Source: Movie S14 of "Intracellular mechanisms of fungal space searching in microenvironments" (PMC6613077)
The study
The authors grow the filamentous fungus Neurospora crassa inside transparent PDMS microfluidic networks and use time-lapse laser-scanning confocal microscopy to ask how physical confinement affects hyphal growth, branching, and the organisation inside the hypha.

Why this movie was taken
It is part of the work on hyphae growing through tight, meandering channels (described in the paper as 5 µm wide) that force changes of direction. The strain carries GFP-tagged microtubules (his-3+::Pccg-1-Bml+sgfp+). A single panel overlays the GFP signal (green) on a grey transmitted-light image of the PDMS structure. Yellow tones within the green probably mark stronger signal, but the movie's colour scale is not stated. No Spitzenkörper dye is mentioned for this movie. Scale bar 5 µm; the path followed is about 150 µm long. No clock is printed and the frame interval is not given; the file has 145 frames, many of them repeats (about 57 distinct).

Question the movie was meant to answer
How does a hypha grow through a channel network that imposes repeated turns, and how are its microtubules arranged along the way?

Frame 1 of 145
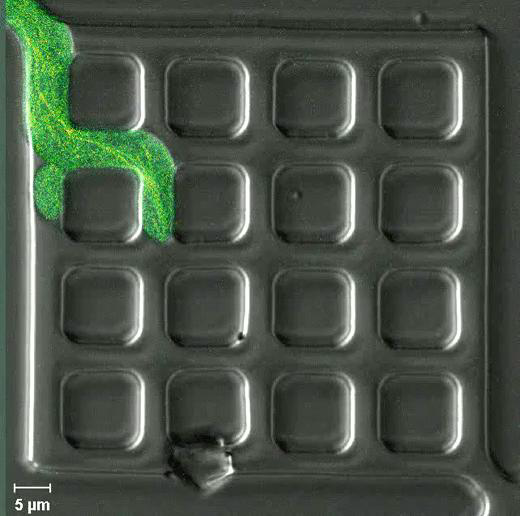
A single Neurospora hypha is growing by tip extension through a lattice of PDMS pillars. Turgor pushes the cytoplasm forward while secretory vesicles add membrane and wall-building enzymes at the apex, and the wall behind stiffens, fixing the route taken. In other work, microtubules serve as long-range tracks for vesicles and organelles, with the Spitzenkörper, an apical vesicle cluster unmarked here, helping to set growth direction. The GFP-tagged β-tubulin reports both polymer and free subunits, so filaments stand out against a diffuse cytoplasmic haze. The experiment asks how the tip copes with repeated forced turns and whether the microtubule tracks follow.

The hypha has already entered at one corner of the network, turned between the first two pillar rows, and turned again, so its leading apex now lies between two second-row pillars. Its body nearly fills the channel and has moulded to the walls. A short, rounded branch leaves the outer side of the first bend and continues along the boundary wall, so the cell is exploring two routes. Microtubules run lengthwise through the main hypha and pass close to the inner corners, a shorter path than the channel midline. The branch shows mostly diffuse signal, so its tracks are probably sparse, or out of focus.

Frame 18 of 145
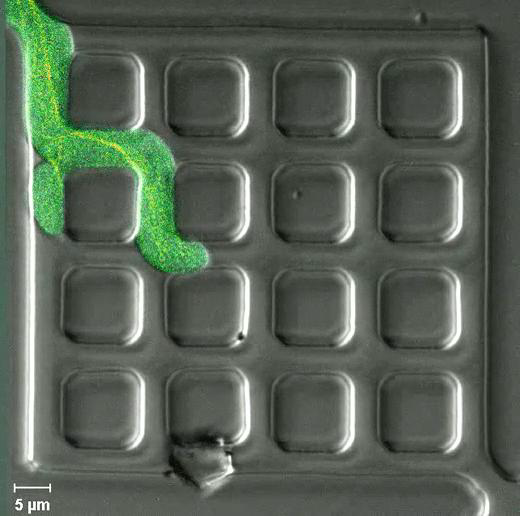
The leading apex has steered sideways, although the channel straight ahead was open. It slid along the far pillar's wall, began curving around that pillar's corner as soon as the wall ended, and now points into the passage between the second and third pillar rows. This timing suggests the tip was released from constraint rather than blocked. In other work, Neurospora hyphae recover their original heading after an obstacle (PMC12109565), and this turn fits such directional memory, probably through a shift in where vesicles are delivered at the apex.

The main apex gained about 6–7 µm and the side branch only 2–3 µm, so growth strongly favours the leader. Microtubules now enter the branch neck, cutting close to its inner corner, so the branch is linked to the parent's tracks; its distal part remains diffuse. In the main hypha, a bundle still cuts the inner corner of the second bend, but filaments are not resolved in the newly turned apex, perhaps because they lie out of focus.

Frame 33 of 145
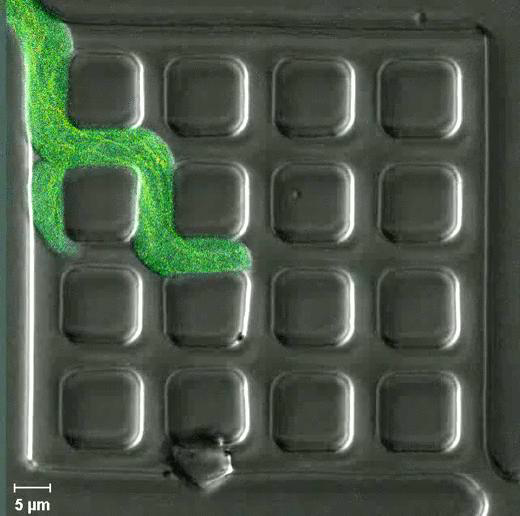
Both tips are now extending in the same direction. The leader has added about 6 µm along the passage between the second and third pillar rows and is just emerging at the next junction. The hypha behind it is still widening, probably under turgor, from about 5.4 to 5.8 µm across. The third-row pillar it slides over has tilted by a few tenths of a micrometre at its near edge while untouched pillars have kept their shape, so the growing hypha presses hard enough to bend soft PDMS.

The side branch has gained about 4 µm, so the leader's advantage has narrowed. It tapers and curls around its pillar's corner into the opening, and its turn matches the leader's heading. This could reflect a shared directional bias, but simple wall-following around a corner would look the same, which weakens directional memory as the sole explanation for the earlier turn.

The prominent corner-cutting bundle is no longer distinct; several finer filaments now curve lengthwise through the second bend and toward the third. The microtubules may have unbundled or rearranged, though a change in focal plane or signal level could contribute. Fine streaks also follow the branch's curve, so its tracks are probably extending with it, while the leading apex remains mostly diffuse.

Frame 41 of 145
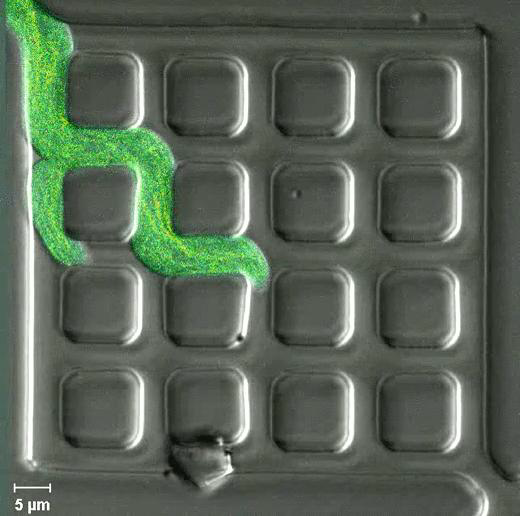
The leading apex has turned again, regaining the heading it had before its last bend. It first grew straight out of the passage, then curved around the corner of the third-row pillar before reaching the pillar ahead, although the way straight on was open. This bend is in the opposite sense to the previous one and hugs a pillar on the hypha's other side, so following one continuous wall cannot explain it. The alternating turns instead favour a remembered diagonal heading, probably with vesicle delivery shifting across the apex whenever a wall ends, though release at either corner could contribute.

The leader gained about 3–4 µm and the branch 1–2 µm, so the leader's advantage has widened again.

Microtubules now converge tightly on the inner corner of the third bend and fan into the passage toward the turning apex. Corner-cutting tracks thus appear at successive bends, probably shortening transport to the tip; the extreme apex remains unresolved.

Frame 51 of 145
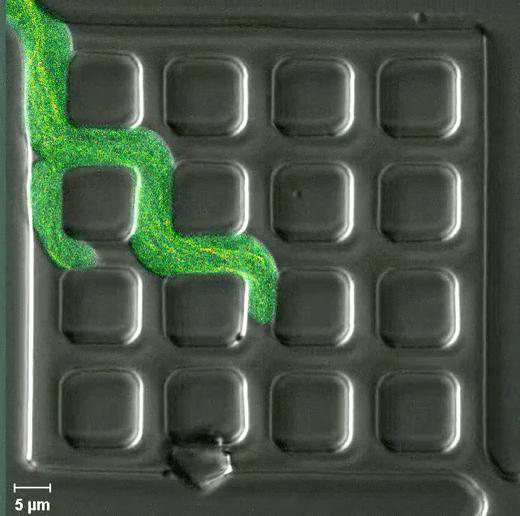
The leader is now extending straight through the passage between two third-row pillars, having completed the turn it began earlier. Its apex advanced about 5 µm, fairly steadily, so the completed bend caused no visible stall. The hypha just behind it has broadened until it presses on both walls, while the narrower apex has drifted from the corner it rounded toward the opposite pillar. That sideways lean fits the diagonal heading proposed earlier, although simple contact guidance could also hold the tip there.

The side branch gained only 1–2 µm and swelled toward the pillar below, so growth still favours the leader, probably through greater vesicle delivery.

Microtubules that converged at the third bend first became less distinct, then a strong bundle appeared along the passage, reaching the fourth bend. One track follows the inner wall, but the brightest runs nearer mid-channel, so corner-cutting is not universal. The array is probably being remodelled as the tip advances, though focus may contribute; the extreme apex remains unresolved.

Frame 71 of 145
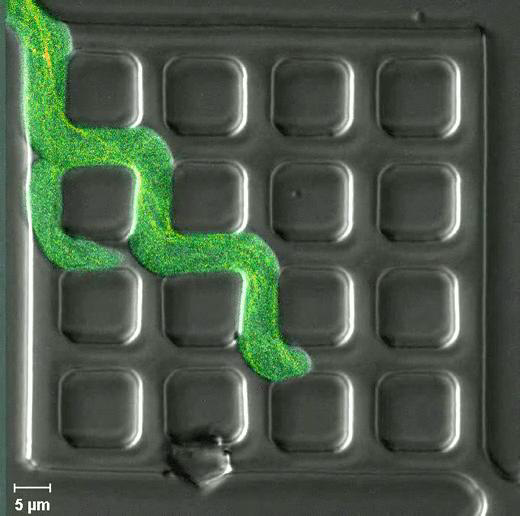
The leader has made another turn, back into its sideways heading, so it is descending the lattice in a staircase. As it left the third-row passage, its apex began bending around the pillar it had been leaning against, before touching the fourth-row pillar ahead. That early, alternating turn supports a remembered diagonal heading, probably through biased vesicle delivery, although release at the corner still fits. The leader gained about 9–10 µm: about 6 µm up to frame 61, but only about 4 µm over the next ten frames. The apex therefore advanced more slowly while rounding the corner, without stopping, probably as its growth zone was reoriented.

Microtubules shifted onto the inner corner of the fourth bend, then crossed diagonally toward the new apex. As these became less distinct, brighter tracks appeared at the third bend's inner corner, and a strong bundle developed far back along the hypha's entry. The array probably keeps remodelling, repeatedly settling into short diagonal routes between opposite corners.

The tapered side branch gained about 3–4 µm and now nears its parent's outer wall, with a narrow gap remaining: contact, avoidance and fusion are all still possible.

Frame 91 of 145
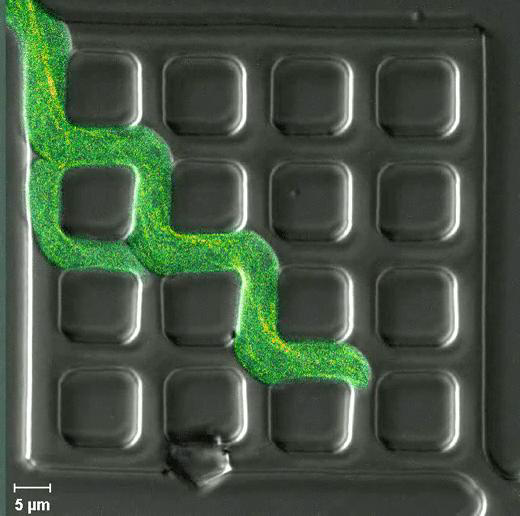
The leader is beginning its sixth bend, again alternating its turning direction. Having crossed the passage between third- and fourth-row pillars, its apex curves around the fourth-row pillar's corner while the way ahead is still open. Repeated release turns toward the same overall diagonal strengthen the case for directional memory, though corner guidance may help. The tip advanced about 9–10 µm without stalling, so vesicle supply evidently keeps pace despite five bends behind it.

The side branch gained about 3.5 µm, half of it before meeting its parent's wall near frame 78. It then slowed by roughly a third and is now edging into the gap between parent and pillar. A boundary persists between them, so fusion is not evident; the wall probably acts as another obstacle.

Microtubules briefly formed a nearly continuous path from the second bend through the fifth, then a strong diagonal bundle joined the inner corners of the third and fourth. That bundle has faded as signal strengthens at the fifth corner, supporting continual remodelling of short-cut tracks, although focus may contribute. A strong bundle also remains along the hypha's entry toward the first bend.

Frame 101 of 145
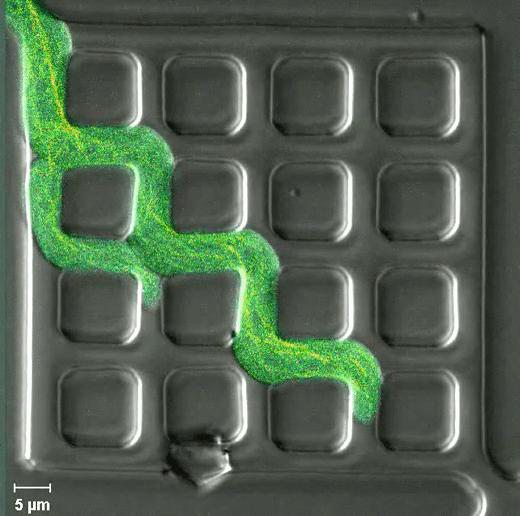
The side branch has resolved its encounter with the parent by steering past it. Its apex rounded the pillar corner and now grows between two third-row pillars, with no visible opening into the parent. Deflection is therefore the simplest reading, with the parent's stiff wall acting like another pillar. The branch gained about 4 µm, roughly three times faster than while it edged along the parent's wall and close to the leader's pace, so its earlier slowing was temporary. It emerged as a narrow apex about 3 µm wide, which probably needs less new wall per unit length.

The leader gained about 5 µm and has completed its sixth bend, entering the passage between fourth-row pillars without an obvious stall. Both tips again share a heading, but the branch had an obstacle ahead, so its turn says little about directional memory.

Microtubules at the fifth bend have changed from a short bundle at the inner corner to a longer track running diagonally across the passage, with streaks continuing into the sixth bend. Tracks thus follow the leader closely, although its extreme apex stays diffuse. At the hypha's entry, the already strong bundle splayed into several strands that met at the first bend's inner corner, then drew into one long strand. A straight track also ran from the parent through the branch neck, supplying a possible transport route to the growing branch.

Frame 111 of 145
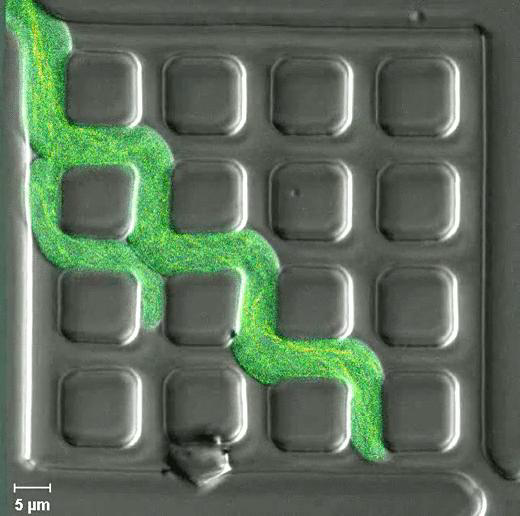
The leader is reaching the end of the passage between the fourth-row pillars and setting up another turn. Its apex gained about 5 µm at a fairly steady pace while drifting from the pillar it had just rounded to the opposite one, and it now leans against that pillar's far corner. The same crossing preceded earlier bends, so the tip apparently keeps pressing toward the overall diagonal even while walls hold it straight. This fits a persistent bias in vesicle delivery, though the seventh bend has barely begun.

The side branch gained about 3 µm and widened behind its apex until it nearly fills its passage, so it still grows independently but again lags the leader.

Microtubules now run from the passage before the fifth bend, past its inner corner and on to the sixth, with fine streaks rounding that corner toward the apex. The tracks are probably extending behind the tip. The strong bundle at the hypha's entry broke into shorter pieces, faded, then partly reappeared, consistent with remodelling or shifting focus.

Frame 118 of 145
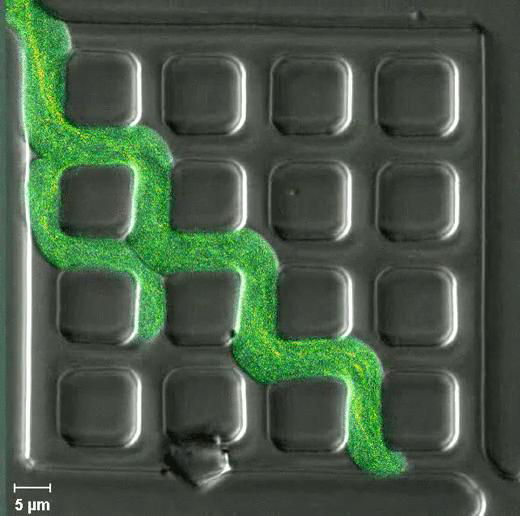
The leader has entered its seventh bend, curving around the fourth-row pillar it was leaning against and into the last corridor along the chamber's boundary wall. Its apex gained about 3 µm without an obvious pause. The tip was already pointing sideways before its outer flank reached that wall, as in earlier release turns. However, the wall closes the way ahead, so this bend would soon have been forced and adds less support for directional memory than the turns into open junctions.

The side branch gained only about 2 µm and now nearly fills its passage. Its apex keeps to the pillar it rounded rather than crossing toward the opposite wall as the leader did, so a shared diagonal bias is not evident in the branch so far.

Microtubules at the fifth bend became less distinct, while streaks now pass through the sixth and down toward the turning tip, probably because tracks are extending and remodelling behind it. At the hypha's entry, a strong bundle has re-formed and sweeps past the first bend's inner corner, again taking the short route. The extreme apex remains diffuse.

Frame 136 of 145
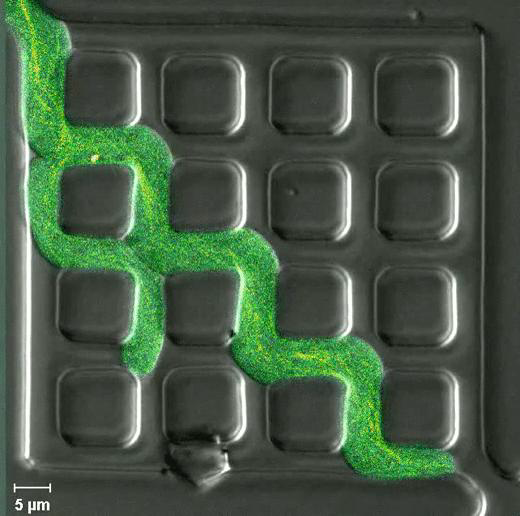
The leader has completed its seventh bend and is running along the last corridor toward the chamber's corner opening. It gained about 7 µm fairly steadily, its flanks filling the corridor behind a tapered apex, so seven bends have caused no lasting loss of tip growth.

The side branch gained about 5 µm, left the third-row passage and curled around the pillar it had been hugging, swelling against the corner of the fourth-row pillar. It is veering away from the leader's diagonal, which weakens a heading shared by both tips. Local wall-following, a separate heading or avoidance of the parent could explain this.

Microtubules now round the seventh bend's inner corner and continue toward the leading apex. Farther back, a track linked the inner corners of the second and third bends, then faded at its forward end, supporting continual remodelling of short-cut routes. A compact bright body appeared between the first and second bends by frame 126, shifted back slightly, and by frame 136 lay 3–4 µm farther tipward. It dimmed on the way, so it probably moved through focus or the bodies may not be the same one; it may be a transported organelle, but its identity is unknown.

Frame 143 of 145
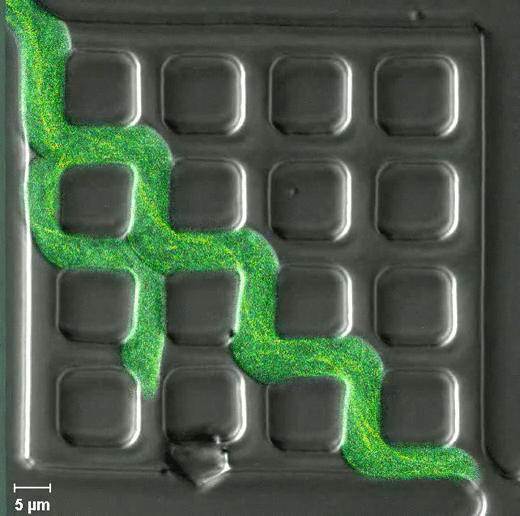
The leader has reached the chamber's corner opening and is bending into it, so the staircase route has carried the hypha diagonally from entry to exit. Its apex gained about 3 µm with no clear stall, first along the boundary corridor and then curving toward the opening. The corner geometry may guide this last bend, so it adds little evidence for directional memory.

The side branch gained about 3 µm. After pressing against the fourth-row pillar's corner, a narrow apex slid off it into the gap between two fourth-row pillars. Its earlier veer was therefore brief, and contact probably redirected the growth zone. A boundary with the parent remains visible, so fusion is still not evident.

Microtubules sharpened into a splayed diagonal bundle from the sixth bend's inner corner to the seventh's, then partly faded. The track between the second and third bends regained its forward end and ran on into the next passage, so these routes can return to the same place, through reassembly or refocusing. The compact bright body crept only about 1 µm tipward before disappearing from view, perhaps by leaving the focal plane; this gives little support for steady transport.

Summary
The Neurospora hypha grows by apical extension: turgor drives the cytoplasm forward, vesicles supply new membrane and wall at the tip, and the stiffening wall behind preserves the route. No clock or frame interval is given, so times are frame numbers. At frame 1 the leader had made two bends and carried a short branch on the outer side of the first. It then alternated direction in a diagonal staircase: third bend by frame 18, fourth by 41, fifth by 71, sixth from 91, seventh by 118, and the chamber exit at 143. It gained about 65 µm without stopping, though it slowed while rounding some corners (frames 61–71). Older segments widened to about 6 µm, and pillars they touched tilted by a few tenths of a micrometre while untouched pillars did not. The branch gained about half as much. It neared its parent by frame 71, slowed along the parent's wall from 78 to 91, then deflected into free space and sped up about threefold by 101. Tubulin-GFP bundles followed behind the leader, often crossing inner corners, and repeatedly formed, faded and reappeared; the extreme apex stayed diffuse.

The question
The movie answers this partly. Growth is clear: the apex extends through each passage, leans on one pillar and rounds its corner, often before meeting the obstacle ahead (frames 18, 41, 71, 91). Successive turns alternate, and the hypha crosses the network from corner to corner (frame 143). Microtubules run mainly lengthwise but tilt toward the diagonal in every passage: on average 9–15° in the sideways passages and 5–9° in the others, always toward the same diagonal. Some lie mid-channel (frame 51). This orientation is thus kept through the bends, but the shortest path through a staircase would give the same tilt. The movie cannot show how the tip chooses its direction, because the Spitzenkörper is unmarked, or whether microtubules steer it. Focus and unresolved apical filaments limit the account, and absolute growth rates cannot be calculated.

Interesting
Release turns: the leader repeatedly turned into side passages while the way ahead was open, alternating pillar sides. This could reflect a remembered diagonal heading; in other work, Neurospora keeps its heading over long paths, with the Spitzenkörper and microtubules proposed to hold it (PMC12109565). I am moderately confident, since corner guidance remains possible and the branch did not clearly share it. Varying entry angle and pillar spacing, with a labelled Spitzenkörper, would test this.

Branch meeting parent: the branch touched or nearly touched its parent, deflected, and kept a visible boundary through frame 143. The parent probably acted as a passive obstacle. I am fairly confident of deflection, but less sure that fusion was absent out of plane. Z-stacks and a cytoplasmic photoconversion assay would check for exchange; an inert obstacle would test passive deflection.

Transient short-cut bundles: corner-to-corner bundles came and went along already built segments (frames 91, 111, 136–143). Bundles may be pulled taut, then slacken or reassemble. Confidence is low to moderate, because focus could mimic this. Fast z-stacks, plus-end markers, laser severing and motor mutants could separate these possibilities.

